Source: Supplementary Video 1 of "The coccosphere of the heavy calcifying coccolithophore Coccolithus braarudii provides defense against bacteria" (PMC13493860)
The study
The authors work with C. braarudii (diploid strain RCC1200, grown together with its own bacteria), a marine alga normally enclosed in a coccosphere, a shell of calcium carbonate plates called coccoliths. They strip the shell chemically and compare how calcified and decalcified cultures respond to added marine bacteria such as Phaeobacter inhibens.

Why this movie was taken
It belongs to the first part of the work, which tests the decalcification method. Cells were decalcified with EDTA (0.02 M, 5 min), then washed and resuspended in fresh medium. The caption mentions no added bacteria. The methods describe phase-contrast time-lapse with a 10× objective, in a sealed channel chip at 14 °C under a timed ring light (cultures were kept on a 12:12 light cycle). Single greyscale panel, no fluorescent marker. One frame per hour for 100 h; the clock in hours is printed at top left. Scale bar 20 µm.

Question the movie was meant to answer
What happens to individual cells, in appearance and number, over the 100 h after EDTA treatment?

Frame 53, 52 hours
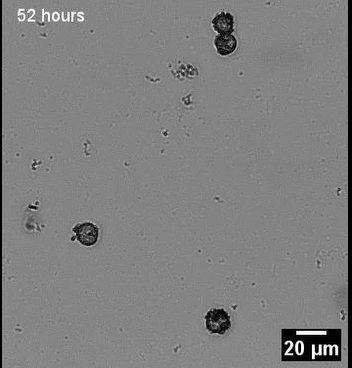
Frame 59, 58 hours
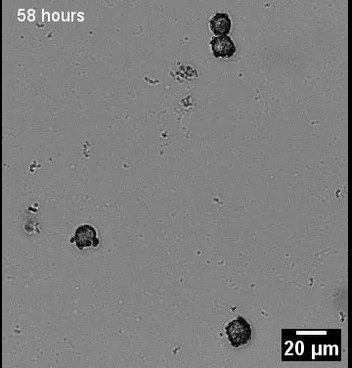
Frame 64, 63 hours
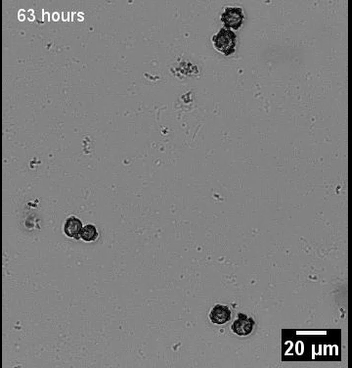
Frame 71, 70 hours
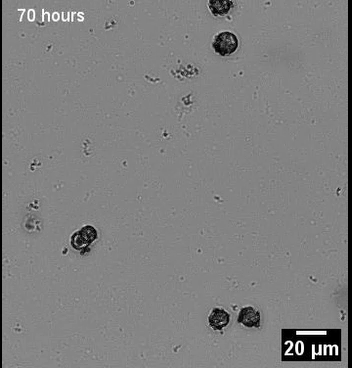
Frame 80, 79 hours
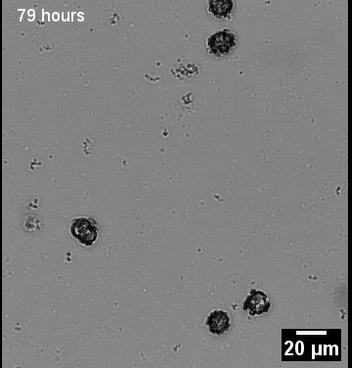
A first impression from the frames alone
The poorly covered lineage keeps dividing without separating, giving a three-body cluster. Seen: the left founder divides by about 61 h while mostly smooth. Its daughters stay attached and turn as one unit for nearly 40 h. One of them appears to divide again at 94-96 h while still attached. The top sisters part after about 18 h, and the lowest, best-covered pair shows a gap within about 1 h. Inference: the shell may help sisters separate as well as protect them, because exposed polysaccharide or scale layers may stick together when plates are missing. If so, losing calcification would change group size, sinking and bacterial contact. Only three lineages were followed, and the second left division is probable rather than certain.

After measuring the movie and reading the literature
Poorly shelled algal sisters stay stuck, divide again
After its chalk shell was stripped, the most thinly re-shelled of three algal cells gave daughters that stayed stuck together for at least 37 hours, and one of them probably divided again while attached; that missing shell makes sisters stick was published in 2018, but that paper saw no second division in stuck pairs.

What counts against the idea comes first. Two of the three pairs from better-covered mothers also stayed joined for 18 h and at least 14 h, and no untreated movie exists. The movie cannot show that missing shell causes sisters to stick.

Coccolithus braarudii normally divides inside a flexible shell of plates. In published untreated cells, sisters part 4-7 h later. Here three cells rebuild a stripped shell.

The observation holds for the left lineage. Its mostly smooth founder divides at 61-63 h. The daughters form one object in 40 of 40 frames at three thresholds, while the same method resolves the lowest pair in 9 of 9. Their axis turns more than 20 deg in 75% of measurable hourly steps, against 19% in the joined top pair, with centres 9.6-13.1 um apart. That is joint tumbling, lasting at least 37 h. The larger daughter reaches about 214 um2, like the founder before division, and by 95-96 h is replaced by two smaller bodies. A whole-cluster length and area test did not register this event, although it registered the four certain divisions. I put a second division at about 85%. One product is pale, its health uncertain.

The comparison is weaker. The lowest pair shows a gap of only about 3 um at first and keeps its distance and angle until 68 h. In the top lineage a parted sister returns at 93-94 h and joins a cluster of about four. Darkness agrees that the left mother was least and the lowest most covered, but does not rank the two top mothers consistently. General stickiness, confinement or an EDTA effect on all cells is a serious rival.

The source text and supplements that I read treat the movie as recalcification and division, and do not mention attached sisters. SI Figs 2-4 show counts only. Main Fig 1B could not be opened.

The proposed mechanism is already published. Walker et al. 2018 (PMC6175242) report that disrupting the coccosphere prevents separation, with polysaccharide at the junction. They saw no further division in paired cells and inferred arrest. What remains new is one lineage in which an attached daughter, recovering from a single stripping, grows and probably divides. Attachment and arrest may thus be separable, but the cause is untested and the case rests on one lineage and its last seven frames. Many pairs, with and without EDTA, stained for calcite, nuclei and polysaccharide, would decide it.

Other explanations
1. General stickiness or confinement in a still, sealed chip, or an effect of EDTA on all cells, independent of cover. For: attachment of 14 h or more in 3 of 4 pairs; re-joining of a parted sister; founders move only about 1 um/h, with MSD nearly flat from 1 to 20 h in the left and top founders (not corrected for stage jitter). Against: the lowest pair shows a gap in 9 of 9 frames; confinement alone does not make the left pair turn as one object. Probability about 0.35; it may act together with the main explanation.
2. The left cell is slower or damaged, which causes both poor recalcification and poor separation. For: last and smallest to divide (about 204 um2 against 237-247); pale late body. Against: it grows and probably divides again. About 0.1.
3. Incomplete cytokinesis (a bridge). Not excluded in phase contrast; Walker et al. found two nuclei and complete membranes in germanium pairs. Low.
4. The third body is not a second division but debris, a dying or extruded protoplast, or an overlap view. For: no whole-object lengthening at 94-96 h; pale look at 100 h. Against: no cell approaches in the frames before; one large daughter is replaced by two smaller bodies. About 15%.
5. Attachment is a segmentation artefact. Against: 40 of 40 frames joined at three thresholds, with the lowest pair as a positive control for a visible gap. Very low.

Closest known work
PMC6175242 (Walker et al. 2018, New Phytologist), opened. Same: C. braarudii daughters with disrupted shells fail to separate; paired cells rise from 4% to 89.5% under germanium; more than 500 paired cells examined, all with defective shells; polysaccharide at the junction; authors conclude that lack of an intact coccosphere causes adhesion. Normal cells part 4-7 h after division (n = 4). Differs: germanium, HEDP or low silicon, i.e. lasting defects, against one EDTA stripping with recovery; their decalcified cells were filmed for 12 h only; they saw no further division in paired cells and inferred arrest. Left as new: 1 attached daughter that grows and probably divides, and long attachment in cells recovering from EDTA.
PMC10098502: keyword search only, nothing relevant. PMC4742977: abstract only.

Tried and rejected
Outline roughness and rim darkness as cover measures: neither separates the mothers. Core and whole-cell darkness agree only on the extremes, so my earlier claim that darkness ranks all four pairs as predicted is withdrawn. Whole-object length and area as an automatic test of the second left division: it detects the four certain divisions but not this one, so confidence is lowered from 90% to 85%. Watershed counts are unreliable when cells overlap in depth. Stage drift on debris is at most about 3.5 px over the movie. The '1, 18, 40 h' ranking is weakened by the lowest pair (about 3 um apart at a fixed angle to 68 h) and the second top pair (not parted by the end).

